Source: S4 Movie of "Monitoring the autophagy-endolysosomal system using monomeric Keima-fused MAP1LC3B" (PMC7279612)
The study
The authors made transgenic mice expressing LC3B, a protein found on autophagosomes and related vesicles, fused to mKeima, a fluorescent protein whose excitation depends on pH. They test it as a reporter of the autophagy-endolysosomal system in the mice and in cultured cells.

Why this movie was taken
It is part of the live-cell imaging of mouse embryonic fibroblasts from an mKeima-LC3B mouse line, kept at 37˚C on a confocal microscope. Green is mKeima excited at 458 nm (neutral pH); red is mKeima excited at 561 nm (acidic pH); the channels are merged, so overlap looks yellow. Cells are in DMEM (nutrient-rich) for 2 min, then the medium is repeatedly switched between EBSS (starvation) and DMEM every 80 s. The switches are not labelled in the frames. One panel, 2 z-planes, one image about every 4 s, for about 4 min 55 s (clock in min:s). Scale bar 20 µm.

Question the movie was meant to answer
Does the balance of neutral and acidic mKeima-LC3B signal depend on the medium, and if so, how soon and where in the cells?

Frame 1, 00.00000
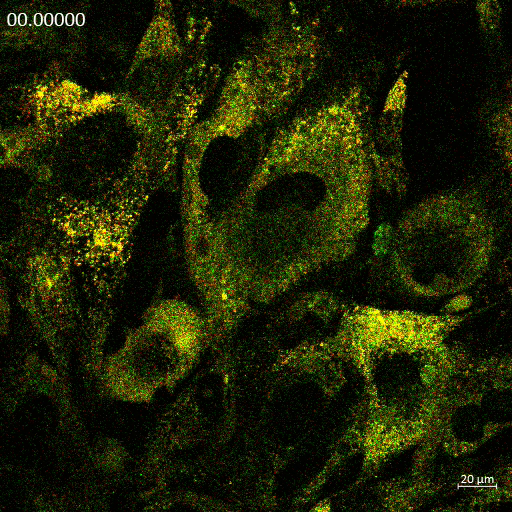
These mouse embryonic fibroblasts carry LC3B fused to mKeima, so the reporter shows both where LC3B is and how acidic its surroundings are. Normally, cytosolic LC3B is joined to lipid on forming autophagosomes. The copies on the inner membrane are carried into late endosomes and lysosomes, where the proton-pumping V-ATPase acidifies the lumen. mKeima resists lysosomal proteases, so its acidic signal can persist there.

In DMEM, amino acids keep mTORC1 active and autophagy low; EBSS removes them and releases that brake. The coming switches test how fast the reporter follows. New autophagosomes generally take minutes to form and fuse, so a change within an 80 s step would more probably reflect pH shifting in existing vesicles than new delivery.

Now, in the fed state, the cells already hold both pools. Several pack bright puncta beside the nucleus, where lysosomes and late endosomes typically gather, and many puncta give both neutral and acidic signal, suggesting intermediate pH or mixed vesicles too close to resolve. Other cells show mostly diffuse cytoplasmic reporter, probably unconjugated LC3B, while the nuclei are largely dark. Fibroblasts thus differ widely in basal load, and each must serve as its own baseline; pixel noise limits reading of single puncta.

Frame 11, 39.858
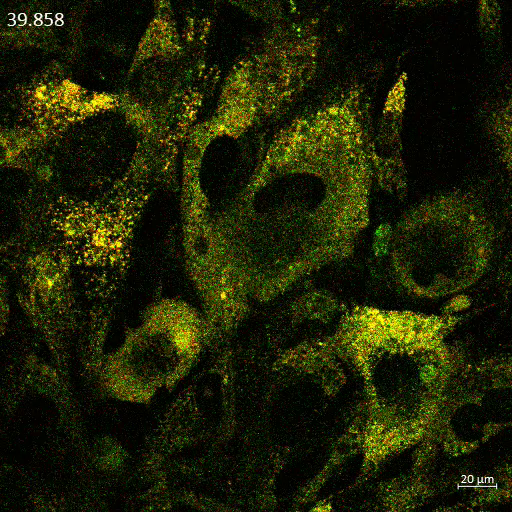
The fibroblasts are still in DMEM and hold their fed baseline: no cell gains a new population of puncta, and the strongly loaded and mostly diffuse cells keep those identities. This fits low autophagosome formation under active mTORC1, although 40 s is too short to measure flux.

The existing vesicles are not static. Within the juxtanuclear clusters the pattern of puncta rearranges while the clusters stay in place, as expected if late endosomes and lysosomes make short motor-driven or diffusive moves around a perinuclear pool.

The reporter balance creeps toward the acidic form by only about 2%, across the field and not just in the loaded cells. It does so because the neutral form fades while the acidic form holds, so slow bleaching of the neutral form is probably the cause; slight acidification should also have raised the acidic signal. A focal shift would not so readily favour one form.

A small body beside the rounded cell stays mostly neutral, so its reporter probably sits outside acidic lumens. The starvation response must exceed this slow drift.

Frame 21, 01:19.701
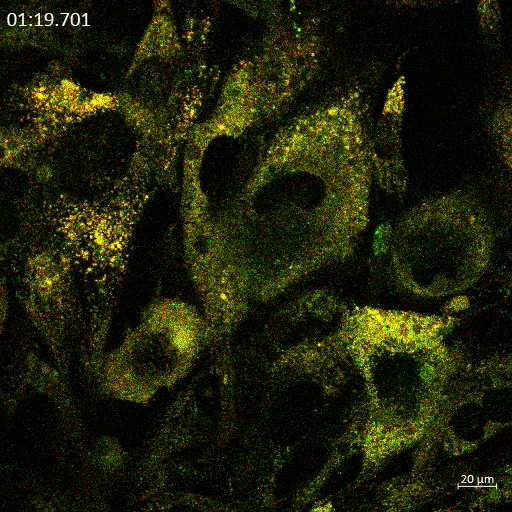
The fibroblasts are still in DMEM, and their reporter balance is essentially steady. The acidic share creeps up by less than 1% over these 40 s, shared by all cells and still through slow fading of the neutral form, so the earlier lean continues weakly and is more probably bleaching than progressive acidification.

A steady balance fits vesicles whose V-ATPase pumping is matched by proton leak, with counter-ion flow limiting the voltage that pumping builds up (PMC9242644). The reporter gives the population average, so individual vesicles could still be acidifying or fusing unseen.

The puncta beside the large dark nucleus keep reshuffling, with no clear net movement inward or outward. That is what short, bidirectional steps by dynein and kinesin would produce, although vesicles slipping through the focal plane would look similar. The mainly neutral body beside the rounded cell also persists. With this flat baseline, a sustained change shared by many cells after the first EBSS switch would be meaningful.

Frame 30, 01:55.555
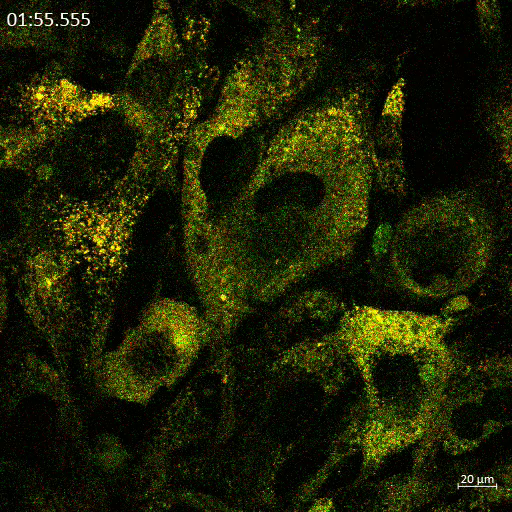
The fibroblasts reach the end of the first DMEM period with their reporter balance still steady. Neither the strongly loaded nor the diffuse cells show a lasting shift between neutral and acidic mKeima-LC3B, so nearly two minutes of fed baseline now precede the first switch.

Vesicle mobility varies within this steady state. Small puncta beside the large dark nucleus keep changing their arrangement while their cluster stays put, but one bright punctum near the lower edge of the large central cell holds its position throughout, with both signals. It may be a large endolysosome or a tight group of vesicles, slowed by its size or by tethering.

The coming switch may change more than amino acid supply. EBSS usually contains less bicarbonate than DMEM, so exchange could also shift extracellular and then cytosolic pH. A rapid change in the diffuse cytoplasm would point toward that; one confined to puncta would favour altered vesicle acidity.

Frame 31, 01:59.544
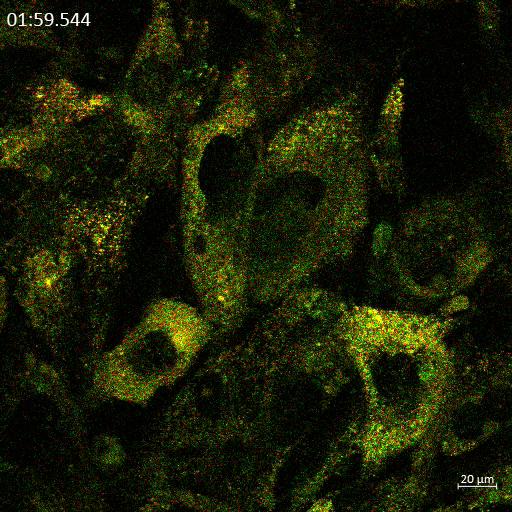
The fibroblasts most likely did not change their LC3B vesicles in these 4 s; a different slice through them is now being imaged. The two punctate clusters flanking the large dark nucleus lose both neutral and acidic mKeima-LC3B signal. A pH shift should trade one form for the other, and fusion or degradation could hardly clear so many vesicles this fast.

Cell outlines change too. The rounded cell's even rim becomes a partial crescent and the large central cell's dark nuclear region blurs, while the smaller cell below and left of it keeps its signal and shows a crisper nucleus. A focal shift explains this mix, probably because fluid exchange at the first EBSS switch disturbed the dish, although the switch itself is unmarked.

The surviving puncta of the upper cluster keep their fed balance. The central cell's cytoplasm and the lower cluster lean slightly toward neutral, by about 5 to 10%. That could be the slice or the start of a real pH rise; it is not the acidic response expected of starvation. The fed baseline now needs comparing within a matched plane.

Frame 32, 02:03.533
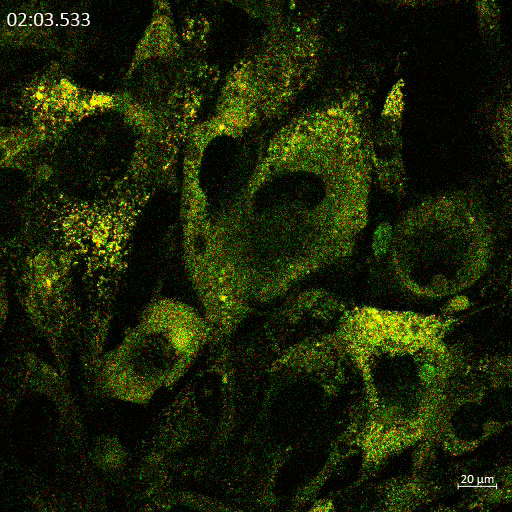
The fibroblasts turn more neutral together. Both clusters flanking the large dark nucleus are back in their old positions, so their vesicles were never lost, but in this restored slice their reporter does not regain its fed balance. Compared with 8 s earlier, neutral signal is up about 5% and acidic signal down about 10%, and the balance falls by a similar 12 to 16% in clusters, diffuse cytoplasm and the heavily loaded cell. New autophagosomes could not do this in 4 s, and focus should not trade one form for the other everywhere.

A shift shared by puncta and free reporter points to a brief rise in cytosolic pH, sensed directly by LC3B facing the cytosol. EBSS has probably not arrived, because the cell-free background still has its DMEM level. Withdrawal of the old medium is a possible cause: a thin layer of bicarbonate medium loses CO2 quickly, and CO2 leaving cells raises their pH. A smaller neutral dip also occurs when the same kind of cells simply have DMEM replaced by DMEM, so this is probably an effect of exchange, not of starvation.

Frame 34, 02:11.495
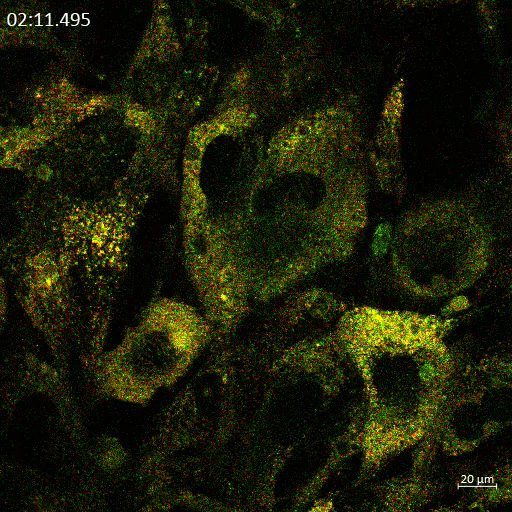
The fibroblasts reverse their neutral excursion and begin to shift toward the acidic form. For the first 4 s the whole field stays neutral-leaning, about 15% below its fed balance. In the last 4 s the acidic share rises in every cell: the clusters and central cell return to about their fed balance, while the smaller cell and the lower lobe of the heavily loaded cell already pass it by roughly 10%. Because the frame is built up line by line, that order probably reflects when each cell was scanned, not which responded first.

The cell-free background dims in both channels at this moment, although the cells gain acidic signal. The new medium, EBSS, is therefore probably reaching the cells only now, and the delay since the expected switch is mostly fluid exchange.

Focus explains the sudden loss of the upper cluster's puncta and the changed outline of the central nucleus, but not a common direction in all cells. Diffuse reporter moves too, so cytosolic acidification probably contributes, perhaps from EBSS's lower bicarbonate; new autophagosome delivery would be too slow. Persistence in a matched slice is the test.

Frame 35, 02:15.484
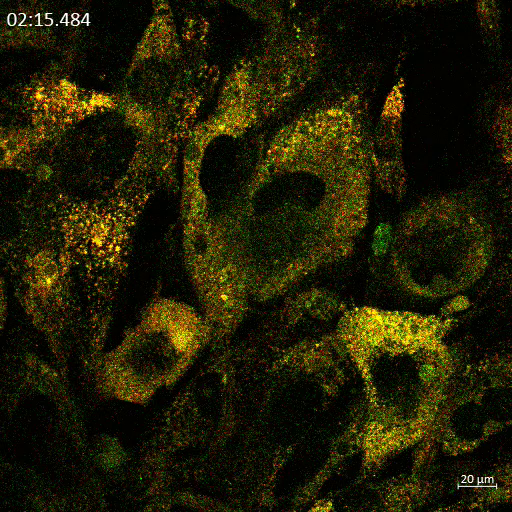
The fibroblasts now show an acidic shift that focus cannot explain, and it is shared by vesicles and diffuse reporter. The upper cluster's puncta are back in their earlier positions, yet they lean acidic where they leaned neutral at 02:03, and the cluster below the large dark nucleus does the same. The central cell's cytoplasm, the smaller cell and both lobes of the heavily loaded cell all stand about 20 to 35% above their fed balance. The spindle-shaped cell's tip moves most, about 50%, and the rounded cell least, about 15%. The body beside the rounded cell remains the most neutral object but also edges toward acidic.

Acidic signal rises while neutral falls, which is what a pH drop does to mKeima. The cell-free background has dimmed further, so EBSS probably reached the cells only seconds ago. A nearly equal change in puncta and free reporter favours cytosolic acidification, perhaps from lower bicarbonate, with LC3B on outer membranes sensing it directly; vesicle lumens may follow. Amino acid loss also drives V-ATPase assembly in fibroblasts, but its pH effect was measured after an hour and is only about 0.2 units (PMC9385660), so it probably contributes little here. New autophagosome delivery is too slow.

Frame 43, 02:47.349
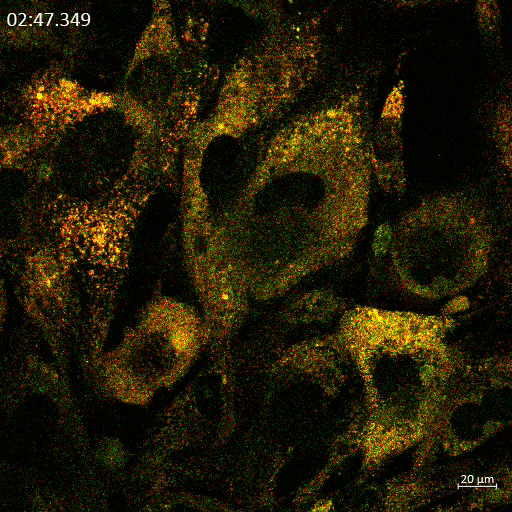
The fibroblasts hold and extend their acidic shift, now in a nearly constant optical slice, so it reads as a real response to the expected EBSS switch. The balance keeps moving for about 20 s, then levels at roughly 40% above the fed state. The puncta on both sides of the large dark nucleus keep their cluster positions with no obvious new population, which again argues against new autophagosomes.

The heavily loaded cell takes part at the same time and to nearly the same degree as the others. Puncta and the cytoplasm between them also move together, by about 35 to 50%. Free LC3B is not in a V-ATPase-acidified lumen, so a drop in cytosolic pH, perhaps in low-bicarbonate EBSS, is the simplest shared cause; it does not exclude added acidification inside vesicles, or unresolved small vesicles in the cytoplasm.

Bleaching of the neutral form is less likely after two nearly stable minutes in DMEM, and it would not raise the acidic signal. The body beside the rounded cell stays the most neutral object, yet its balance has moved the same way. Reversal on return to DMEM, expected near 03:20, would be the strongest test.

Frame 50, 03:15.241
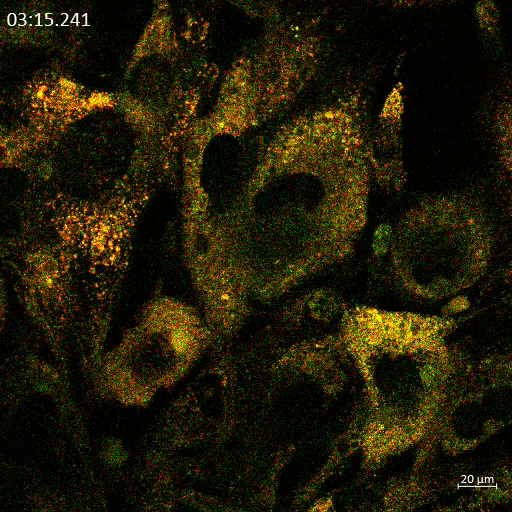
The fibroblasts stay acidic to the end of the expected EBSS step, but the shift has stopped growing and begins to relax. Over these 28 s the balance slides back by about 5%, gradually and across the whole field, as the acidic form falls and the neutral form holds or rises slightly. Puncta on both sides of the large dark nucleus still lean clearly acidic and keep their clusters, without an obvious new population.

A peak followed by a slow partial return fits a pH load that cells are starting to correct. In other fibroblasts, Na+/H+ exchange and bicarbonate uptake export acid after such a load, and they may be doing so here; faster bleaching of the acidic form could add a little. Continuing autophagosome delivery would more probably keep adding acidic signal. The relaxation precedes the DMEM return expected near 03:20, so it is not yet recovery due to medium.

Reporter-free spaces become clearer in the heavily loaded cell, probably unlabelled organelles or vacuoles, as the slice drifts slightly. The body beside the rounded cell changes too little to interpret.

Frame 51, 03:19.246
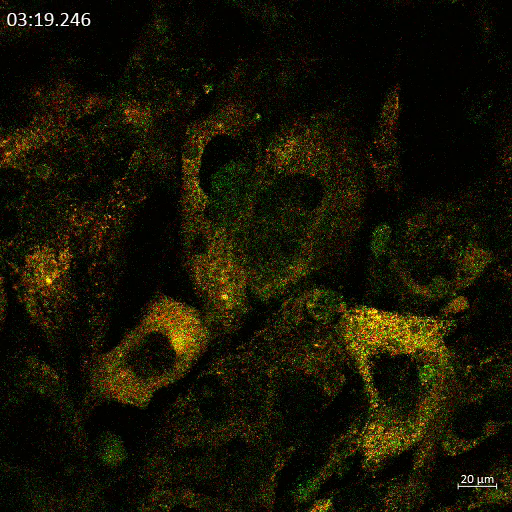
The fibroblasts have probably not emptied or neutralised their LC3B vesicles in these 4 s; the slice has moved again, close to the expected return to DMEM. The clusters flanking the large dark nucleus lose neutral and acidic mKeima-LC3B together, whereas a pH rise should trade acidic for neutral signal. The smaller cell below keeps its signal with a crisper nuclear edge, and the rounded cell's rim breaks into a crescent, much as at the first expected switch. Fluid exchange probably displaced the focus both times; the taller cells may stay in view while flatter ones drop out.

A diffuse, mainly neutral patch now occupies part of the dark oval space beside the central nucleus. It lacks puncta, so it is probably reporter outside acidic lumens, newly in the slice, rather than de-acidified vesicles.

The remaining signal above the large nucleus, the smaller cell and the heavily loaded cell, all still measurable, keep the acidic balance of the EBSS step. No reversal has started.

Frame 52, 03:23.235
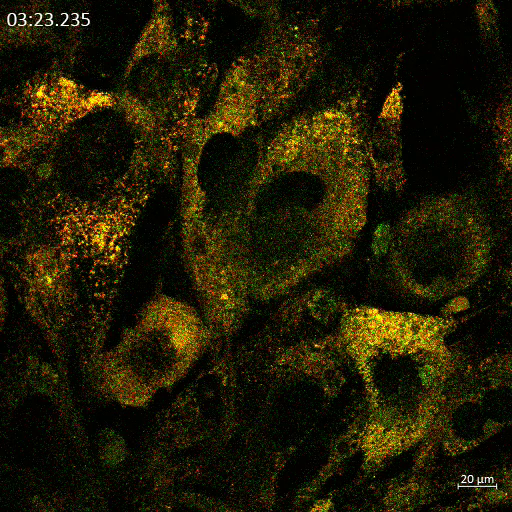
The fibroblasts' LC3B vesicles were still there, and now that they are back in the imaged slice they prove to be as acidic as before. Both clusters flanking the large dark nucleus regain their puncta in place, while the rounded cell's rim closes. The neutral patch in the oval space beside the central nucleus largely disappears, confirming that it belonged to another level of the sample.

No reversal has begun. Puncta in both clusters, the central cell, the smaller cell and the heavily loaded cell all keep the balance they had at 03:15, still about a third above the fed state. The cells have therefore held their lower pH through the disturbance itself, which shows that moving the dish or the focus does not by itself push the reporter back toward neutral.

If the exchange has started, the cells are probably still bathed mainly in EBSS, because the cell-free background also remains close to its EBSS level. Bicarbonate-rich DMEM could raise cytosolic pH once it reaches them; mTORC1 reactivation and vesicle turnover would probably be slower.

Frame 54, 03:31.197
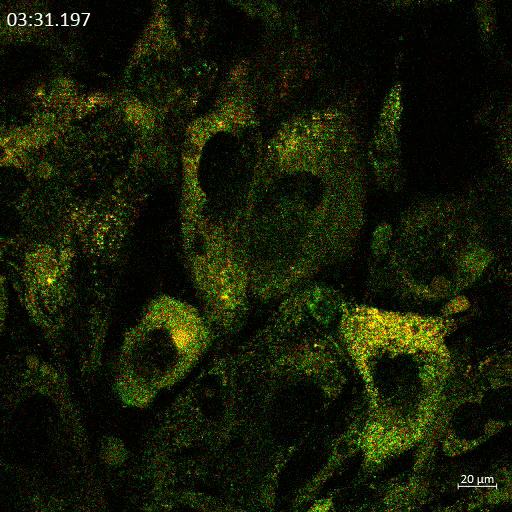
The fibroblasts shift abruptly toward neutral mKeima-LC3B, about 10 s after the expected DMEM return, after staying fully acidic for the first 4 s of this interval. Within one further frame the balance falls by about a third across the field, to slightly below its original fed level. The cell-free background starts to brighten at the same moment, so DMEM is probably arriving now and the cells respond within seconds of it.

The slice moves too, so the near-loss of both clusters is not vesicle clearance. Focus cannot explain the common direction in cells that stay in view: the smaller cell below, the central cell, the spindle-shaped cell's tip and the heavily loaded cell's lower lobe all turn more neutral, as acidic signal falls and neutral rises.

The smaller cell's juxtanuclear patch looks a little less neutral than the diffuse reporter around it. Because the image merges two planes taken at different instants during a fast change, this does not establish which moved first. Diffuse reporter changing this fast favours a cytosolic pH rise, perhaps from bicarbonate-rich DMEM. New autophagosomes or mTORC1-driven turnover would be too slow.

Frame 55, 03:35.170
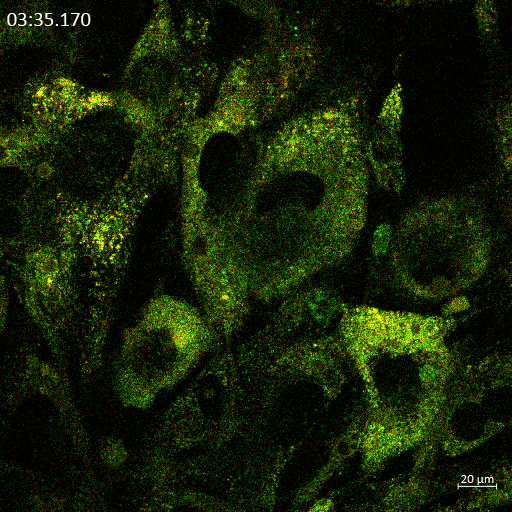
The fibroblasts' existing LC3B vesicles now share the return to neutral, about 15 s after the expected DMEM return. Both clusters flanking the large dark nucleus are back in the imaged slice in their old positions. Their puncta, which leaned acidic in this slice late in the EBSS step, now give overlapping to neutral-leaning signal. This passes the matched-slice test better than the last frame could, although a few acidic puncta remain.

The central cell, the smaller cell with its juxtanuclear patch, the spindle-shaped cell's tip and the heavily loaded cell all move the same way. The change is again similar in puncta and in the cytoplasm between them, and it goes past the starting point: the balance is already about a quarter below that of the first DMEM period.

That pattern fits a cytosolic pH rise, perhaps from bicarbonate, sensed directly by reporter facing the cytosol and possibly reaching lumens through proton leak or reduced pumping. An overshoot is what cells can show when an acid challenge that they had begun to correct is removed, so that is a possible cause. Either way, the speed points to reversible pH change rather than vesicle turnover; persistence still needs checking.

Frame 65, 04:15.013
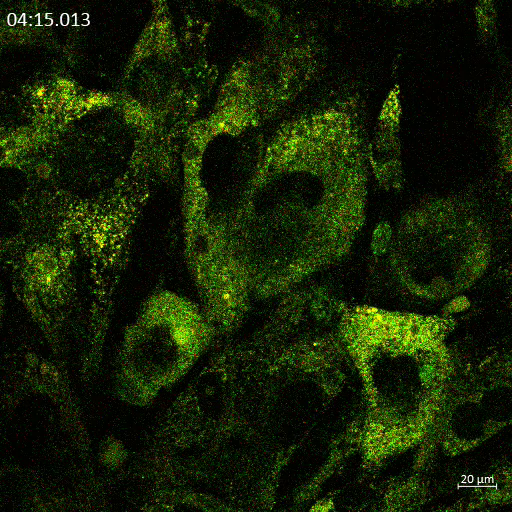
The fibroblasts hold their return toward neutral mKeima-LC3B through about 40 s more of expected DMEM, so the reversal passes the persistence test. Most of the remaining change comes within about 8 s, when the smaller cell and acidic puncta above the central cell lose their last acidic lean. After that the balance is nearly flat.

It settles about 28% below the balance of the first DMEM period: neutral signal is back at its starting level, but acidic signal is about a quarter lower. The cells have therefore not simply returned to where they began; they probably sit at a higher pH than when fed at the outset.

Both clusters flanking the large dark nucleus keep their places, with puncta still reshuffling within them. The same vesicle pool has probably gone acidic and back, without replacement by new autophagosomes. Recovery of the neutral form also argues against bleaching as the cause of the EBSS shift. It does not separate amino acids from bicarbonate or pH as the trigger.

The smaller cell's lower end dims, probably by slow focus drift. The next EBSS switch, expected near 04:40, will test repeatability.

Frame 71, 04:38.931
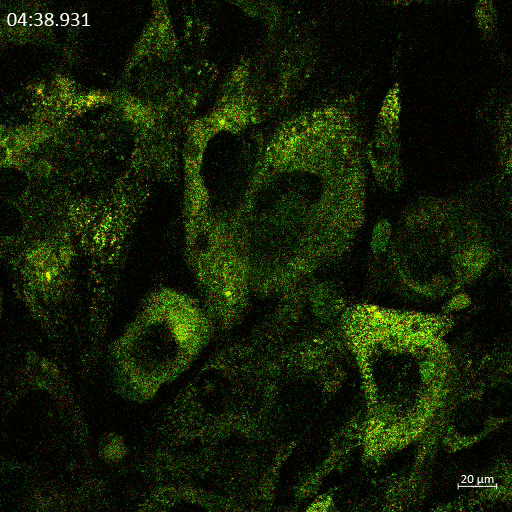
The fibroblasts keep their post-starvation balance for another 20 s. Puncta in both clusters flanking the large dark nucleus still give overlapping to neutral-leaning mKeima-LC3B signal and continue reshuffling, with no slide back toward acidity. The balance also shows no return toward the more acidic one of the first DMEM period, so the higher pH has now lasted about a minute; whether it is a settled state or a slow overshoot cannot be told from this step.

In the last 4 s the clusters and the central cell's upper margin dim in both forms, while the rounded cell's rim becomes brighter on one side. Joint loss without exchange between forms is not an acidic shift or vesicle clearance. It is the third such slice change about 80 s apart, which strengthens the link to fluid exchange and suggests that the next switch is starting.

The smaller cell below and the heavily loaded cell, still well in view, remain overlapping to neutral-leaning. No immediate response is expected if EBSS needs several seconds to reach the cells, as at both earlier switches, so repeatability is still untested.

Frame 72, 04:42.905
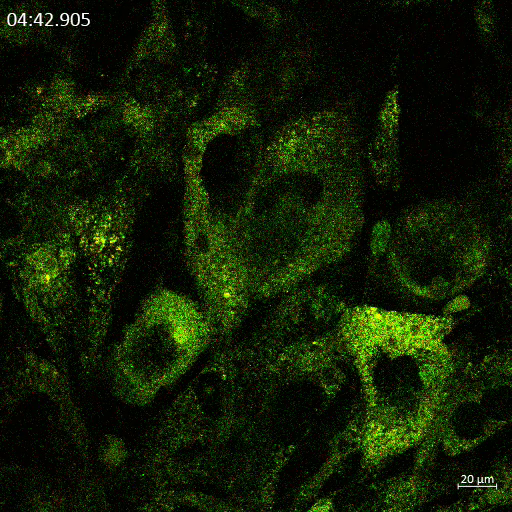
The fibroblasts show no second acidic shift yet, about 3 s after the expected EBSS switch; if anything they move slightly the other way. The reporter balance falls by about 7% across the field. The smaller cell's juxtanuclear patch and the heavily loaded cell, both still well in view, become a little more neutral, and so does the dimming upper margin of the central cell. This resembles, more weakly, the neutral excursion at 02:03. Loss of CO2 while old medium is being withdrawn could again raise cytosolic pH, and the cell-free background suggests that DMEM is still present.

Vesicles above and below the large dark nucleus now part ways: the upper cluster fades in both forms, while puncta in the lower cluster become brighter and more distinct. The heavily loaded cell's nuclear edge also sharpens, so the slice has moved again, and the lower-cluster vesicles have come into focus rather than newly formed. A few of them lean acidic, but the cluster as a whole does not, and this is not a starvation response.

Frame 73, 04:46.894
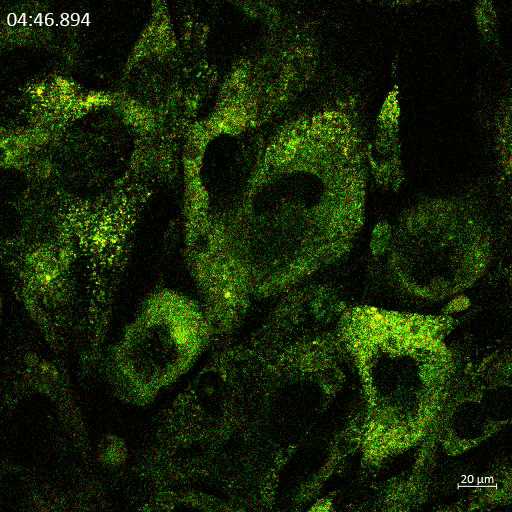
The fibroblasts stay on the neutral side, about 7 s after the expected EBSS switch, and the small neutral move of the last frame persists. The upper cluster beside the large dark nucleus and the central cell's upper margin brighten in neutral and acidic mKeima-LC3B together, which means vesicles and cytoplasm have come back into the slice, not that new autophagosomes formed. The lower cluster's vesicles remain in place, so this slice is closer to the pre-switch one.

In it, both clusters and the diffuse cytoplasm lean about 8% more neutral than before the disturbance. The few acidic-leaning puncta seen 4 s ago no longer stand out. The smaller cell's juxtanuclear patch and the heavily loaded cell, in view throughout, show the same slight shift, so it is probably a real, small rise in pH while medium is exchanged, as before the first acidic response.

The cell-free background still has its DMEM level, so EBSS has probably not yet reached the cells, and there is no need to invoke slow cytosolic buffering. A second acidic response is neither shown nor excluded.

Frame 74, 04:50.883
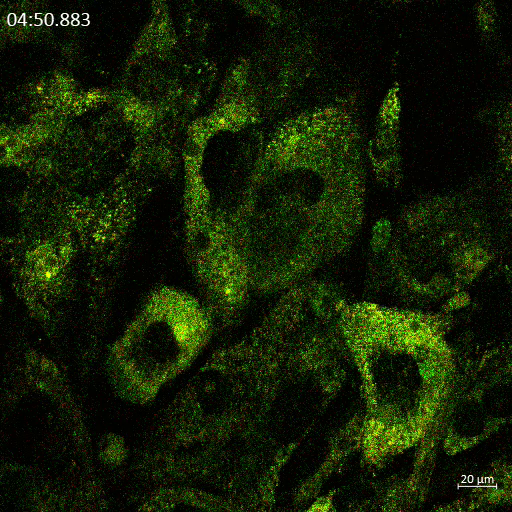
The fibroblasts probably begin a second acidic shift here, about 11 s after the expected EBSS switch, as at the first. The smaller cell and the lower lobe of the heavily loaded cell, both in view throughout, move from neutral-leaning toward a more mixed balance by about 30%. The upper lobe moves less, and the clusters and the central cell hardly at all. Because the frame is built up line by line, this gradient probably means that the change began while the image was being taken, not that these cells respond first; the same pattern marked the first onset at 02:11.

The cell-free background begins to dim as it did then, so EBSS is probably just arriving.

The slice moves too: both clusters flanking the large dark nucleus dim in both forms, and the smaller cell's nuclear edge sharpens. That is not vesicle clearance.

The shift includes diffuse reporter, so falling cytosolic pH, perhaps from low-bicarbonate EBSS, is a likely early step. New autophagosome delivery would be too slow. The recurring timing supports a repeatable, medium-dependent response, but one frame in a displaced slice cannot confirm it.

